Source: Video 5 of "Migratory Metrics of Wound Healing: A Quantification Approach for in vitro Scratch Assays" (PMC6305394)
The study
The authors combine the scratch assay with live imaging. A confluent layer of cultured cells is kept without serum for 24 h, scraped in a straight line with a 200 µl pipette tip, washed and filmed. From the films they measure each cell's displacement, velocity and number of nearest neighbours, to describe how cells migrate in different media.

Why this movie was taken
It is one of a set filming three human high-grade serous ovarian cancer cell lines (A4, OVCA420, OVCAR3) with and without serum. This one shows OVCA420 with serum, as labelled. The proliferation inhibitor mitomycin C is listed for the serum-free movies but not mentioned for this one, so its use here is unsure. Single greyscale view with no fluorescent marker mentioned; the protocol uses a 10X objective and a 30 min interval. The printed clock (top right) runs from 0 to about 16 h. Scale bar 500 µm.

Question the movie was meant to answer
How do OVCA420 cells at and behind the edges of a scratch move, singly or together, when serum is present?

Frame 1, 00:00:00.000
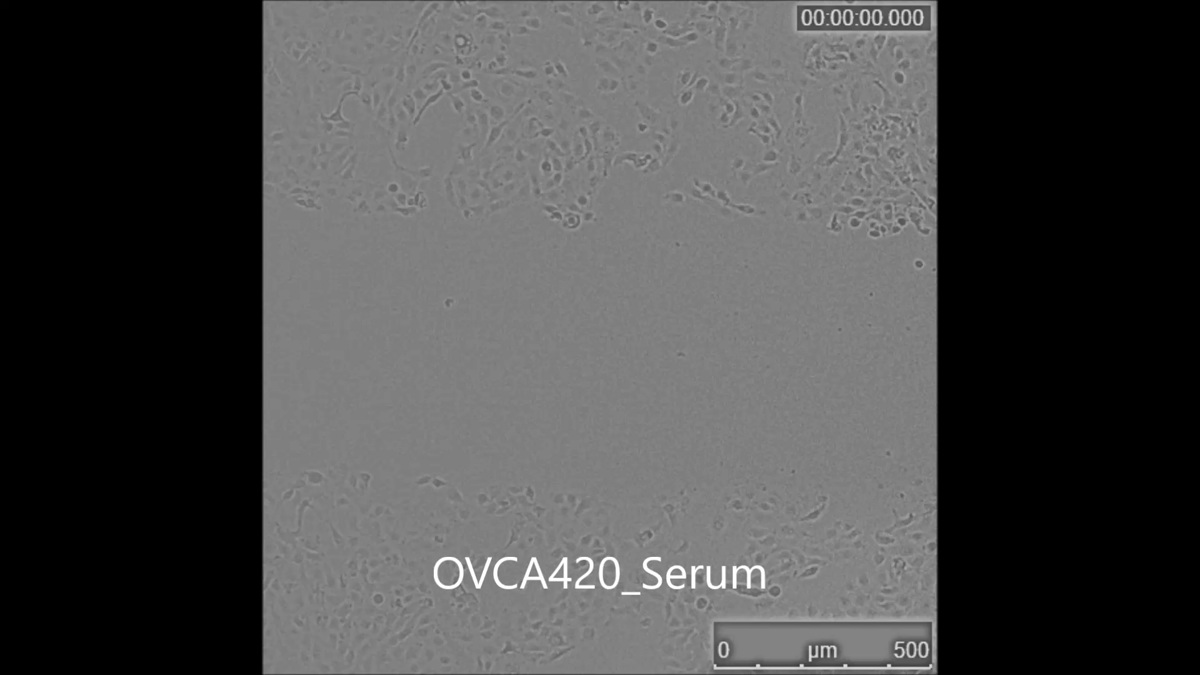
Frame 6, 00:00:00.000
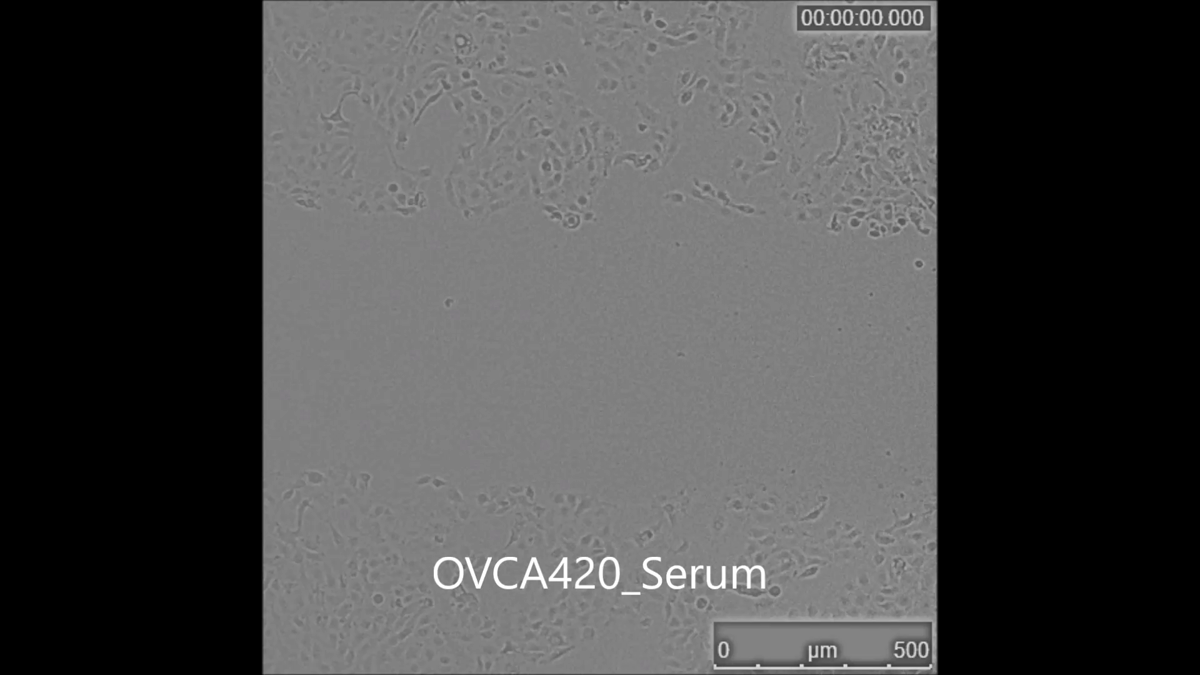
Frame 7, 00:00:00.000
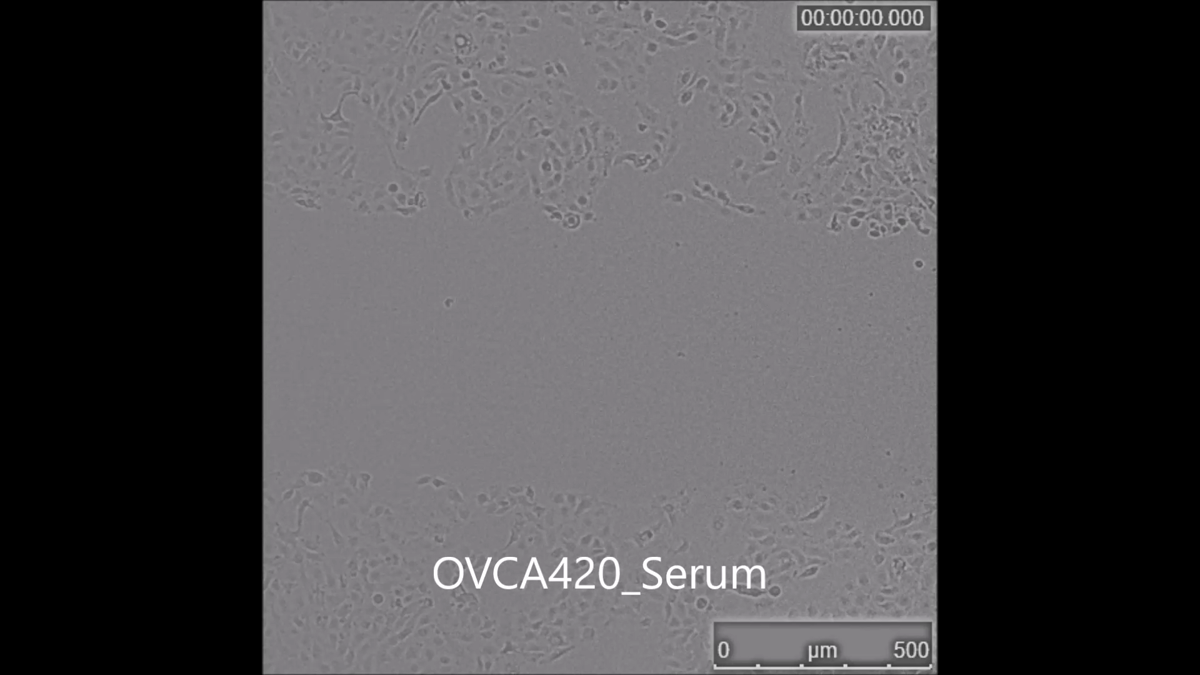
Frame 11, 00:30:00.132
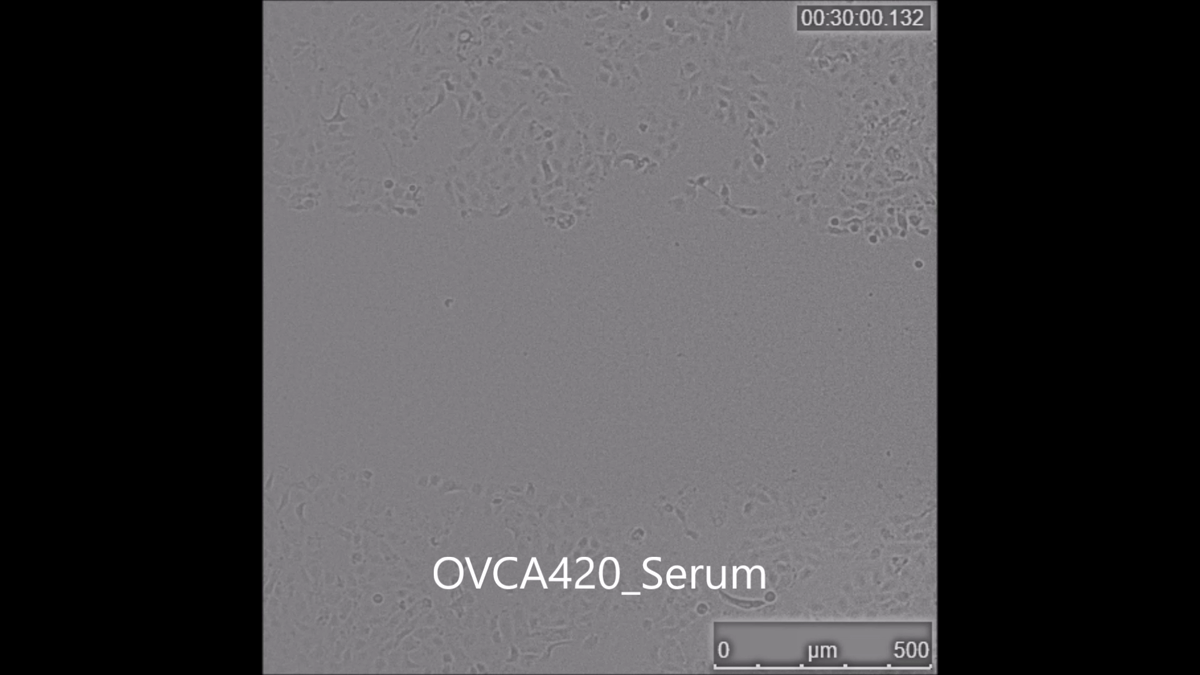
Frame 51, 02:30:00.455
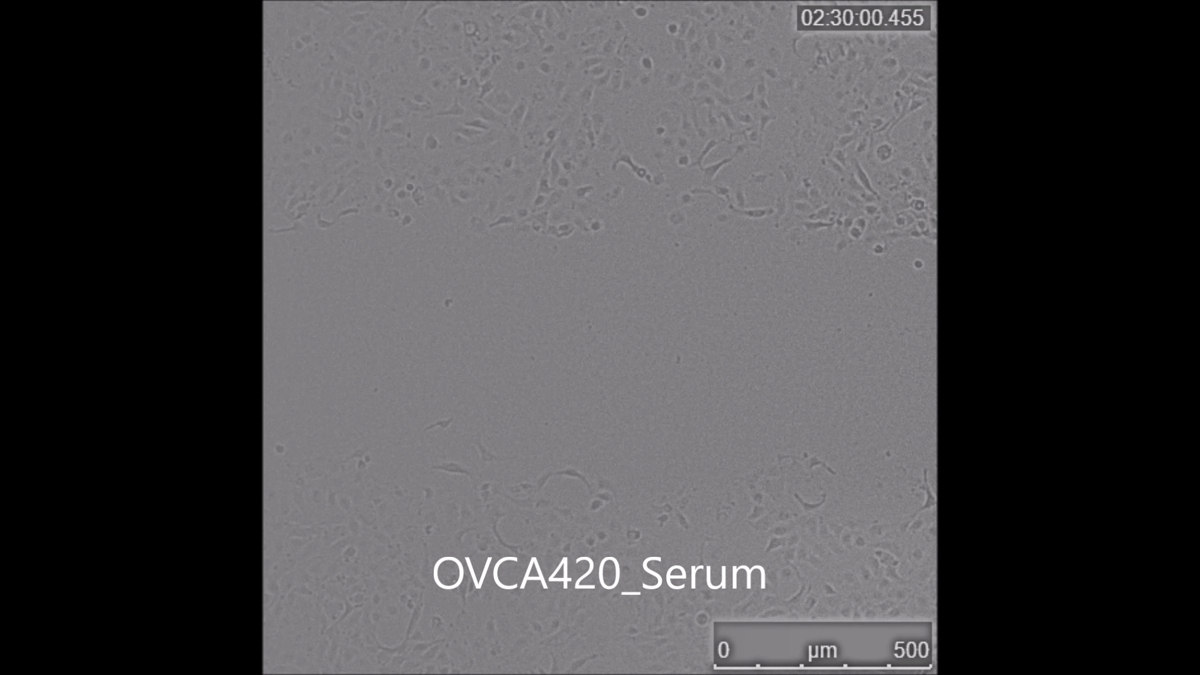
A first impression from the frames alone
An inert round cell starts moving only when touched, then travels about 150 µm without spreading. The cell keeps its place for more than 7 h, is touched by a cell from the cluster near 8 h, moves beside that companion for hours while still round, and by 15 h is up against the advancing file. The coincidence of contact and movement suggests towing or carrying by the companion, or adhesion rescued by contact. If towed, motile cells could recruit non-motile or even dead cells, which would matter for clumped ovarian cancer cells in ascites. Delayed recovery of the cell's own motility remains possible.

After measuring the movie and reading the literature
Crawling cell apparently carries a round, motionless neighbour
In a scratch wound of ovarian cancer cells, one round cell that had not moved for seven hours began to travel when a crawling cell reached it, and went about 165 µm beside that cell without spreading; whether it was carried or woken is not shown.

Scraping a cell layer leaves a few rounded cells in the gap. Did one of them begin to crawl, or was it carried? The test that would decide, a viability or adhesion marker, is missing from these films, so the cause stays open.

The event itself is clear, in one cell. For seven hours the round cell kept its place, with a median step of 0.26 µm per half hour, no more than specks of dirt. At 7.0-7.5 h a spreading cell came down from the cluster and touched it. Steps rose to 4, 12 and 15 µm, and by 16 h it had gone 165 µm. Its dark area stayed near 140 µm². The companion was about 19 µm away at all 18 time points, and their steps correlate.

'Towed' is not the best word. The round cell was in front of its companion at first and behind it in only 4 of 17 steps; it was mostly pushed or carried ahead.

In the A4 film with serum, one round cell and one doublet lay still until cells arrived at 3.5-4 h, then took steps of up to 22 µm; crowding hides their identity after about 5 h. So 3 of 3 bodies with a clean rest before contact moved on contact. Of 4 bodies without neighbours, 3 stayed still, but one compact OVCA420 cell under TGFb travelled 104 µm, part of it with nothing near it. Cells of this line can therefore move while barely spread, and motility woken by contact remains a serious rival at about 20%. In the main movie a small speck did not move with a cell beside it.

I favour physical carriage, about 70%. Seen: rest, contact, movement, closeness, no spreading. Untested: that the companion supplies the force and that the passenger is inert or dead.

The source paper does not report it in the passages and figures read; its plots give closure, sample tracks, speed and neighbours. The nearest paper opened shows amoebae carrying beads they bump into, in 24 of 44 encounters; astrocytes gather corpses after a scratch. What remains new is the passenger: a resting round cancer cell at a wound edge. My searches covered only open titles and abstracts. It is a new case of a known kind, resting on few cells, and a reminder that trackers may count passengers as migrants.

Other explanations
1. Contact wakes the round cell's own motility (about 20%). For: the timing fits equally well, and the compact OVCA420 TGFb cell moved unaided. Against: no visible protrusion, unchanged area, companion at touching distance throughout. That mover differed: it never rested and its outline was irregular.
2. Delayed recovery coinciding with contact (about 7%). Against: seven hours at the noise floor, then onset in the contact interval; 3 of 3 clean bodies began as cells arrived. Three bodies is few.
3. Drift, flow or tracking error (under 3%). Specks stay within about 3 µm. Identity is least sure at 11.5-12 h, when a second dark round body comes about 12 px away; the images still separate them.
4. Partial engulfment of the body by the companion is a form of carriage and cannot be excluded at this resolution.

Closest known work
Nearest, PMC6364505 (opened): Dictyostelium pick up microparticles on contact by unspecific adhesion; 24 of 44 collisions led to transport. Same: a resting object starts to move on contact and travels with a crawling cell. Differs: amoebae and beads. Left as new: a resting round cancer cell as the passenger at a wound edge, 1 clear case plus 2 shorter ones.
PMC3312890 (opened): after an in vitro scratch, astrocyte processes stick to corpses, gather and engulf them. Differs: astrocytes do not migrate; corpses are drawn inward.
PMC8918985 (opened): keratocyte sheets contain 'non-sticky' followers lacking substrate adhesion; their leaders are not significantly slower. Differs: cells already in the sheet.
PMC13522565 (listing only): zebrafish epithelia clear apoptotic cells by engulfment.

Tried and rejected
Drift and repeated frames: rejected. Towing as the main geometry: behind in only 4 of 17 steps. Third A4 body (614,306): excluded; it had a neighbour from the start and the tracker and image disagree at 4 h. OVCA420 TGFb body (494,204): excluded; it moved 10-11 µm per step at the start beside neighbours and rested only about 1 h. OVCA420 TGFb body near (402,180): first taken as contact without movement; re-measured, it moved 11 µm per step beside its companion until 2 h, then stayed still with a visible gap and almost no neighbour signal, so it is neither support nor a clean counter-example. Specks as contact tests: one stayed still with a cell beside it at 14-16 h, which goes against general sweeping but may be dirt fixed to the plastic. Video 2 candidate: bad seed, discarded. Second dark body at the file tip: begins inside the cluster, no rest phase to test.

